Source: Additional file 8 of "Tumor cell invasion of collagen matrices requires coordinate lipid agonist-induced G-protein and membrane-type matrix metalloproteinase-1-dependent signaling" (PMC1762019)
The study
The authors test how two lipid signalling molecules, LPA and S1P, and matrix metalloproteinases (MMPs, enzymes that can cut matrix) affect the movement of human tumour cell lines on flat surfaces and in three-dimensional type I collagen gels.

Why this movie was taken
It is one of a set comparing protein inhibitors of metalloproteinases (TIMPs). HT1080 human fibrosarcoma cells were seeded on the surface of a 3.75 mg/ml collagen gel containing 1 μM LPA, in a small glass casing laid on its side so that the gel is seen from the side. The medium contained 5 μg/ml TIMP-3, described as an inhibitor of soluble and membrane-type MMPs and ADAMs. Single greyscale panel, apparently transmitted light; no fluorescent marker is mentioned for this assay. The movie covers 24 h; the methods give one image every 10 min, which fits the 145 frames. No clock, labels or scale bar are visible. The paper does not say which side of the frame is the gel surface, or which part of the 48 h assay is shown.

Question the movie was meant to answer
What do HT1080 cells do at and within an LPA-containing collagen gel when TIMP-3 is present?

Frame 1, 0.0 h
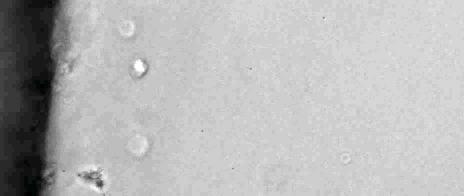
HT1080 fibrosarcoma cells are being tested for their ability to leave a surface and enter a dense fibrillar type I collagen gel containing LPA. LPA acts through G-protein-coupled receptors, which in other cells drive Rho-dependent actomyosin contraction as well as protrusion and motility. To advance in 3D, a cell must either cut the fibrils, for which membrane-anchored MT1-MMP is a major collagenase in HT1080, or deform itself and squeeze through the pores. TIMP-3 blocks soluble and membrane-type MMPs and also ADAMs, so the experiment asks whether invasion stalls, continues by a protease-independent route, or leaves cells moving only along the surface.

At the start, most of the matrix is empty. The steep boundary beside the dark zone is probably the gel surface seen edge-on, and the small irregular bodies along it are probably attached cells, though the dark zone hides any cells within it. A few rounded bodies lie a short way inward, without obvious protrusions; they could be rounded cells already in the gel, or cells or debris on the glass. A darker, angular body near the edge may be a spread cell or a clump. One still frame cannot show which of these are alive, motile or truly embedded.

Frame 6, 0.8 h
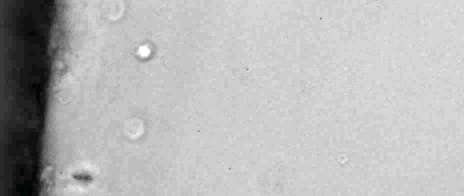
The cells near the boundary are active or at least mobile, but none clearly advances into the empty matrix. The dark, ragged body draws in its inward-pointing end within the first half hour or so and becomes a compact oval by 0.8 h. This would fit a live cell whose actomyosin pulls back a weakly anchored protrusion, though a shift in focus could contribute.

Three rounded bodies move steadily along the boundary, each by roughly one body diameter, while the specks and the small ring farther in show only slight frame drift. Amoeboid migration could reach this pace, and the brightest body does change outline on the way. However, their shared direction and similar distance, without obvious protrusions, suggest that something is carrying them, such as slow fluid flow or local gel movement. This weakens the idea that they are embedded invaders, so the boundary's identity also stays open. TIMP-3's effect on invasion cannot yet be judged.

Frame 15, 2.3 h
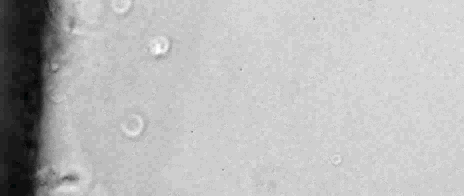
The HT1080 cells are behaving more independently now, which makes active movement more likely. Measured against the specks deeper in, which share a small drift with the boundary, the bright rounded cell moves inward by about one diameter. Most of this happens before 1.3 h, and then it slows. The ring-shaped body nearest the upper edge wavers, then also ends up farther inward, while the other barely shifts. A single flow would not easily carry neighbours so differently, so my earlier carriage idea is weakened.

The bright cell elongates, rounds up and turns irregular before appearing ring-like, probably through cortical contraction, although moving in depth would also change its look. Such rounded, amoeboid movement would fit a protease-independent route, but these bodies may still be gliding along glass rather than penetrating collagen. Meanwhile, the dark body shifts slightly back toward the boundary cluster, and cells at the upper edge rearrange, with one projecting slightly inward by 2.3 h. The deep matrix remains uninvaded.

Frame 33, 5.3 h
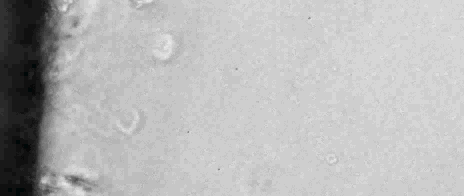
The HT1080 cells are changing shape and shuttling back and forth rather than invading steadily. Relative to the deeper specks, the bright rounded cell retreats almost a diameter toward the boundary by 2.8 h, then turns back, ending only about half a diameter beyond where it began. I earlier read its inward shift as slowing; it now looks like one leg of a reversing path. It stays rounded, so cortical contraction without stable polarity is plausible, though passive rocking on glass or in fluid remains possible.

The rounded cell at the upper edge also shifts inward after 3.3 h, becoming irregular, while the lower ring holds its place as its rim fades to a crescent, perhaps through a focus change. Near the boundary, the dark body stays compact until 4.8 h, then by 5.3 h stretches into a tapered, inward-pointing form, probably renewed protrusion. Protrusion therefore seems to persist with TIMP-3, but the deep matrix stays empty, and without an untreated comparison this cannot be credited to the inhibitor.

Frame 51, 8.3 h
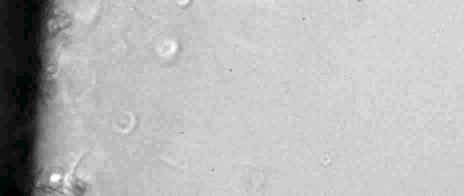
The HT1080 cells keep remodelling their shape at the boundary, and the lower cluster swaps one protrusion for another. The tapered dark body lengthens a little to about 5.7 h, then its tip pulls in or leaves focus, so it is a blunt, shorter body by 6.0 to 6.2 h and ragged later. Beside it, bright rounded material appears by 5.8 h and gathers into one compact body by 7.3 h, probably a rounded, contracted cell. A short stub rises from this cluster by 7.5 h and is a thin, slanting process nearly two rounded-cell widths long by 8.3 h. Actin-driven extension is likely, although a collagen bundle pulled taut by contracting cells could look similar. Faint streaks in the nearby matrix might also be strained fibres.

The bright rounded cell swings about one diameter along the boundary and back between 6.3 and 7.3 h, while the specks stay put along that axis, and ends slightly farther inward. The lower ring barely moves, so one shared flow still explains this poorly. A rounded cell at the upper edge now lies farther in, but it may be a new arrival. The deep matrix remains uninvaded.

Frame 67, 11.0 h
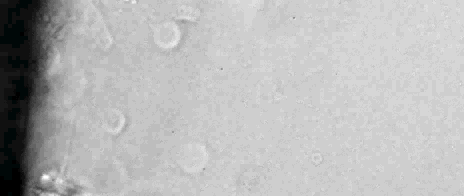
The HT1080 cells keep extending and withdrawing processes with little net invasion, suggesting that protrusion machinery works but adhesion or traction is short-lived. The lower cluster's long process is gone by 8.8 h, regrows from a stub along the boundary by 10.5 h, then fades. Near the upper edge, a spindle-like body lengthens until 10.5 h; by 11.0 h its tip has pulled back, and a jagged boundary projection has gone too. Actin-driven extension followed by actomyosin retraction is likely.

Relative to the specks, the bright rounded cell shifts mainly along the boundary before 8.8 h, then largely stalls. A smaller rounded cell enters, elongates by 9.7 h and settles against it; the lower ring stays put.

The slanting streaks shift inward until a pale, broad disc appears among them by 10.2 h. They may have been an out-of-focus elongated cell that rounded up, rather than strained fibres, or the disc may have entered from another depth. Farther in, the matrix remains empty.

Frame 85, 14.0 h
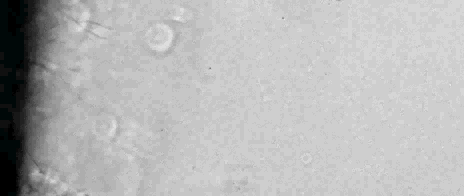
The HT1080 cells are now sending thin, branching processes inward from several sites along the boundary, the clearest probing of the matrix so far. Short dark processes appear at the upper edge and mid-boundary by 12.0 h; the mid-boundary one forks, becomes long and straight by 13.0 to 13.5 h, then mostly disappears by 14.0 h. At the upper edge, by contrast, a cell holds a forked pair for at least an hour. Actin-driven extension into collagen pores is likely, with adhesion deciding which processes last. Taut fibre bundles, or cells coming into focus, could contribute. A thin line also joins the lower cluster from 13.0 h.

Allowing for the drift shared with the specks, the bright rounded cell and lower ring barely move, so protrusion and displacement remain uncoupled. The pale disc fades and slanting streaks return by 13.0 h, favouring an out-of-focus, shape-changing cell over strained fibres. Protrusion clearly continues with TIMP-3 present, but no cell body follows into the deep matrix.

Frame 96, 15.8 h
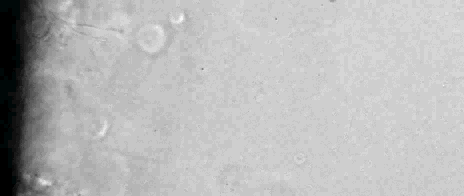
The HT1080 cells are stabilising some protrusions while losing others. The forked pair at the upper edge persists throughout; measured against the specks, its tips extend inward by about two-thirds of the bright rounded cell's diameter, mostly by 14.7 h, then hold. This suggests actin-driven growth followed by adhesion to collagen, although the body at its base does not follow.

Mid-boundary, the earlier process fades as a slanting one appears by 14.7 h. It thickens into a tapered dark body by 15.0 to 15.2 h, seems to lose its link to the boundary and change orientation by 15.5 h, then blurs. It could be a small cell or cell part pulling its rear free, the best entry candidate yet, but a structure crossing focus would look similar.

The lower cluster's thin line disappears by 15.0 h as its cells compact. The small cell beside the bright one rounds up and separates slightly, probably by cortical contraction. Protrusion therefore persists in TIMP-3, but the deep matrix stays uninvaded.

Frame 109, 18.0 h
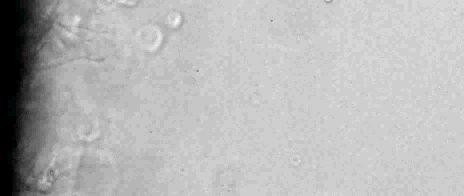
The HT1080 cells are still cycling processes along the boundary. Mid-boundary, a Y-shaped process is clear at 17.0 h, its thick arm ending where the blurred dark body lay. That body was therefore probably the out-of-focus tip of an attached process, and my earlier idea of a cell part detaching and entering the gel now looks weaker.

The arms fade by 17.3 h. Nearby, a long, thin process with a forked tip appears by 17.7 h; by 18.0 h it has one leading tip, roughly half a bright-cell diameter farther in. This fits actin-driven extension with one branch stabilised as another retracts, although focus changes could contribute. The forked pair nearly holds, allowing for drift, until 17.7 h, then fades, so its adhesions may be weakening or it is leaving focus.

Shorter processes now fan from its base. The bright rounded cell barely moves relative to the specks, and the lower ring mainly regains its rim. No cell body follows the protrusions, and the deep collagen remains uninvaded in TIMP-3.

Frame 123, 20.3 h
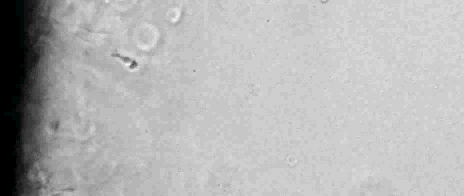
A slender HT1080 cell, or a cell part, now appears to leave the boundary and enter the gel, the clearest body movement so far. The mid-boundary process lengthens until 18.3 h and has lost its visible link to the boundary by 18.5 h. By 18.8 h a dark thickening lies along its path with a thin front ahead, as if contents moved into the process and the rear released. The body shortens by 19.2 h and re-extends obliquely inward by 19.5 h, its thick part advancing about 1.4 bright-cell diameters between 18.8 and 20.0 h, far beyond drift. By 20.3 h the front withdraws and the body falls back about half a diameter, trailing a process toward the boundary.

This fits an extend, anchor and contract cycle with unstable polarity. Pore squeezing, residual proteolysis or crawling on glass could each explain it. The bright cell stays put, and no resolved cell reaches the deep matrix in TIMP-3.

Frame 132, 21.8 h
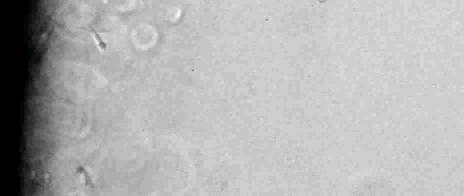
The slender HT1080 cell that entered the gel reverses its polarity and travels back toward the boundary, so its entry was not a commitment to invade. Its boundary-facing process is mostly drawn in by 20.7 h, leaving a compact, spiky body. New processes reach back by 20.8 h and fork by 21.0 h. The cell is stretched and reoriented by 21.3 h, then shortens as its thick end follows, retreating about a body length overall. Protrusion at the old rear, then actomyosin contraction, would explain this; it ends beside the upper-edge processes, perhaps following an existing track. Its continued self-directed motion favours a whole cell over a passive fragment.

Near the lower boundary, a second dark body moves along and slightly inward, becoming sharper, elongated and branched from 21.3 h, probably another migrating cell coming into focus. Mid-boundary, a thin process extends between 20.7 and 21.3 h, then fades. Motility thus continues in TIMP-3 without lasting directional penetration; the deep collagen stays uninvaded.

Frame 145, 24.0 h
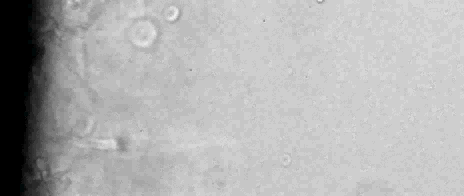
The HT1080 cells remain motile to the end, and the clearest late movement is a cell migrating along the boundary rather than deeper into the gel. The second dark body travels along the boundary and slightly inward until it nearly leaves view at 22.5 h. A dark body near there at 23.0 h, probably the same cell, turns back along the boundary and elongates by 23.7 h, with a wavy process linking it toward the lower cluster. By 23.8 h the body has come off that process, whose free end is left behind. It moves about 1.4 bright-cell diameters along the boundary between 23.7 and 24.0 h, with overlapping positions. This suggests that its front reached ahead before its rear released and was drawn up by contraction.

Nearby, a bright process barely lengthens from 22.5 to 23.3 h, then gains about one bright-cell diameter by 24.0 h, probably by actin-driven extension. At 24.0 h the dark body lies at its tip, so the thick end there is the arriving cell, not a body carried inward by the process. Contact is uncertain, because the two could overlap at different depths.

The slender cell blends into the upper-edge processes after 22.2 h, while the bright rounded cell stays put. Protrusion and local movement persist, but the deep collagen stays uninvaded. In the companion movie without inhibitor, HT1080 cells cross most of the field in 24 h, which makes a TIMP-3 effect likely.

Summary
HT1080 cells enter dense collagen by extending actin-driven processes, anchoring them to fibrils and pulling the body forward with actomyosin. They pass obstructing fibrils by cutting them or squeezing through. LPA is known to promote contraction and motility, while TIMP-3 should limit matrix cutting.

Here, protrusion was frequent but lasting body advance was rare. Until about 11 h, cells mainly changed shape, shuttled and formed short-lived processes. Rounded bodies, present from 0 h, showed no sustained protrusions. The bright one gained about two of its diameters inward relative to the specks by 11 h, then nearly held its place; the lower ring shifted along the boundary early and then stayed almost still.

From 12 h, thin branching processes probed the matrix. Some lasted hours, including the forked pair seen at 14.0 h. A slender cell, or cell part, separated from the boundary at about 18.5 h, advanced until 20.0 h, then reversed and returned by 21.8 h. A second cell moved along the lower boundary from about 20 h, turned back, and by 24.0 h lay at the tip of a process growing nearby. The deep matrix stayed uninvaded.

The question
With TIMP-3 present, HT1080 cells stay motile, repeatedly protrude from the boundary and make shallow, often reversible excursions. None is seen reaching the deep gel in 24 h. The processes at 14.0 and 18.0 h, the excursion at 18.5 to 21.8 h and the cell moving along the boundary at 23.0 to 24.0 h show persistent motility; the empty deep matrix in every frame shows limited penetration.

The study's companion movies supply the comparison. Without inhibitor, the cell front goes from about one seventh to about 70% of the field in 24 h, and with TIMP-1 it nears the far side. With the broad metalloproteinase inhibitor GM6001, cells protrude but stay within roughly the first fifth. The TIMP-3 movie resembles GM6001, which supports inhibition of invasion by TIMP-3. This is one field per condition, cell numbers at the boundary differ from the start, and magnification may differ. In the uninhibited movie cells invade from the dark side, so the dark boundary here is very probably the gel surface. The dark zone hides cells, movement within collagen cannot be separated from crawling on glass, and later invasion is possible. TIMP-3 also blocks ADAMs, so the movie does not show which enzyme matters.

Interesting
First, protrusion and body movement are uncoupled: processes extend and branch while cell bodies usually stay behind. In other work, MMP activity, particularly MT1-MMP, is needed only in the tightest collagen pores, where the nucleus cannot pass (reviewed in PMC6160491). A trapped nucleus could explain the pattern here, as could weak adhesion. I am confident of the pattern, not the cause. Labelled nuclei and actin, looser gels and an MT1-MMP-selective block would test it.

Second, the slender cell reverses polarity after entering, perhaps returning along an existing track. LPA, initially in the gel, may have equilibrated and lost directional value. The reversal is fairly certain; its reason is speculative. Imposed LPA gradients and fibril reflection imaging would help.

Third, the deep specks and the lower ring shift toward the dark boundary by about two bright-cell diameters over 24 h, while the specks keep their spacing. The dark edge recedes only partway with them until about 16 h, then widens again. Contractile cells might compact the gel, but this is weakly supported: in the uninhibited movie, where cells invade most of the field, the specks hardly move, whereas in the TIMP-1 movie they drift. Gel or stage drift combined with a thickening dark layer would also fit. I have low confidence in compaction; embedded beads, cell-free gels and myosin inhibition would distinguish these.

